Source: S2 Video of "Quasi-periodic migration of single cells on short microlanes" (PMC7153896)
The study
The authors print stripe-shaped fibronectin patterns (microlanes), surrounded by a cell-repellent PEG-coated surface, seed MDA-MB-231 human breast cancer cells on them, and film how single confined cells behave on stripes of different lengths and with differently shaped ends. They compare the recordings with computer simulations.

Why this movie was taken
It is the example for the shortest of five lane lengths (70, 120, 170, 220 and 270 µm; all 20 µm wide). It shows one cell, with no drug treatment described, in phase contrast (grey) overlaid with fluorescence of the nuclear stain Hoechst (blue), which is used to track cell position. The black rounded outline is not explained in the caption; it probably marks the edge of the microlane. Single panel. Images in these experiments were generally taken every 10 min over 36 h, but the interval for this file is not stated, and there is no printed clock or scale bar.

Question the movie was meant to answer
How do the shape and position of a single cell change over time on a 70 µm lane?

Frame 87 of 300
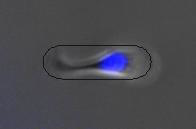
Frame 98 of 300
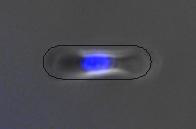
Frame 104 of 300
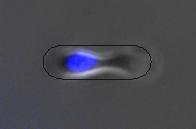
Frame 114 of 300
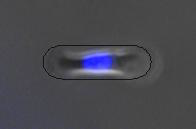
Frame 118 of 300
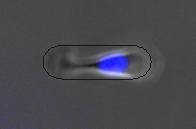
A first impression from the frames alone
The emptied side is rebuilt in two ways: outward from the body after the tail thins to a thread, or in place from a foothold that stayed broad. Seen: after deep excursions (about 92, 132, 185, 226-227) the stalk becomes a thread, breaks or fades. A broad extension then grows from the body and its sheet reaches the lane end (about 95, 135, 190, 231) before most of the nuclear return. At frames 94 and 188 this extension sits between the body and a separate remnant. A later cycle (274-286) is similar but less clear, because faint material reappears near the lane end first. After shallow excursions the other way (196-201, 246-258) a necked foothold widens without detaching. Known: membrane tension and retained adhesions can both influence where Rac-driven protrusion starts. Inference: losing the tail may be a mechanical threshold that permits a new front, so reversal on a lane no longer than the cell could be triggered by rear release rather than by the front meeting the lane end.

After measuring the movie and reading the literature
Tail loss is common but not the switch
A cancer cell on a short adhesive stripe often lets its trailing side thin and break before spreading back over it, but in this cell half of the late turns, and in two other cells most turns, happened with no broken thread, so losing the tail is not a required switch for turning round.

No movie here tests a cause: nothing was cut, and no tension, adhesion or Rac signal was recorded. What follows is about order of events in three cells.

The trailing side of this cell really is lost and rebuilt. In 4 of 5 turns at the right end (92, 131, 185, 226) the left stalk thins to a thread, often leaves a remnant, and a broad sheet grows out from the body. In the three left-end turns inspected closely, the right neck narrows and widens again without detaching. The fifth right-end cycle is mixed.

The proposed rule fails. All five deep excursions are to the right and all five shallow ones to the left, so depth cannot be separated from side. On the left side alone, material was lost and respread at 36-40 with the nucleus barely displaced, while a broad foothold persisted to 130 with the nucleus far right.

Tail loss is not a required switch. Half of this cell's late turns lack it. In S3, five of nine turns begin at an intact tail (one less certain), some with the tail tip ruffling before the front reaches the lane end; three follow tail retraction. In S1, 9 of 26 turns follow a thread drawn in, 15 start from a compact cell and 2 from an extended rear. Nor is loss promptly sufficient: the left side was nearly empty from 270 to about 281, yet the nucleus returned only from about 285, and loss at 36-39 gave only a partial return. At 131 the new swelling sits on a thread still joined to its foothold. In the other direction, timing is close in four cycles, and a break at 60-61 was followed by a slow return, so a helping role remains possible.

The source paper already reports the outward route in text, Fig 1a and the Fig 4a drawing and explains it by exploring protrusions that reinforce themselves. A review of the same cells on lanes describes oscillating back protrusions and reversal by competition between ends. That account, with local adhesion deciding where regrowth starts, fits best but is inferred. What is left as new is descriptive: two ways of regrowth in one cell on a 70 µm lane.

The paper says cells on 70 µm lanes do not move periodically, and Figs 2 and 3 support this for the group of 95; its example cell nevertheless turned back from the right five times. Unknown frame interval and faint sheets near the visibility limit restrict all timings.

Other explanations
1. Mechanical threshold: rear release permits the new front (first reader). About 10%. For: close timing in 4 of 5 right-hand turns; 9 of 26 S1 turns follow a snapped-in thread by 1-3 frames. Against: turns with no loss (5 of 10 here, at least 4 of 9 in S3), slow return after 270-281, onset on a joined thread at 131. A weaker 'release helps' version is not excluded.
2. Front meets the end, is quenched, the rear catches up, the free side repolarizes (source paper). About 25% as the full account; it fits most S1 turns, including compact ones. Here the right rim is at or past the outline nearly throughout, so arrival at the end does not obviously time each turn.
3. Left-right difference in lane or adhesion, or a misplaced outline. About 50% likely to contribute alongside any of these: the right rim reaches about 10 px (6.5 µm) past the outline, the left does not. The paper also reports transient protrusion onto the PEG, and Fig 7 shows it, so misplacement is not needed. Not testable without the fibronectin image.
4. Visibility limit: a very thin sheet may be invisible in phase contrast, so 'loss' may be thinning (background 95th percentile 3 grey levels, threshold 4). Likely adds ordering errors; it would weaken both the threshold idea and my onset timings.

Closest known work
PMC7153896 (source, opened): nearest. Same cell line and assay; tail draw-in followed by a new lamellipodium on the free side is already reported. It lacks the foothold route.
PMC11062138 (opened, passages read): review; MDA-MB-231 cells on 1D lanes show moving and spread states with oscillating back or both ends; long-lasting back protrusions raise reversal chance; models couple ends by membrane tension and a clutch. It does not describe stalk failure on a lane as short as the cell.
PMC6863396 (search opening only): membrane tension and rear retraction in 3D; not new fronts after tail loss.
PMC5863766 (search opening only): rear- versus front-driven starts under guidance cues.
Hennig et al. 2020, cited in PMC11062138, was not found by search and not read; it may cover more of this.
Left as new: only the description, in one cell on a 70 µm lane, that one side can regrow either outward after tail failure or from a surviving foothold.

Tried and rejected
Depth of excursion as the rule: rejected; it is confounded with side in 10 of 10 late turns, and early left-side events break it. Lagged correlation of mid-left occupancy with nuclear position peaks at lag 0 (r = 0.82 after sign reversal), so it gives no order of events. The gap test is threshold-dependent: it misses 92-93, where a break is visible, and flags isolated frames 69 and 285, so it was used only with the images. An earlier reading that the break at 60-62 had no following turn was dropped: the nucleus drifted back from about 65 to 80. Frame interval of this file is unknown; lags are in frames.

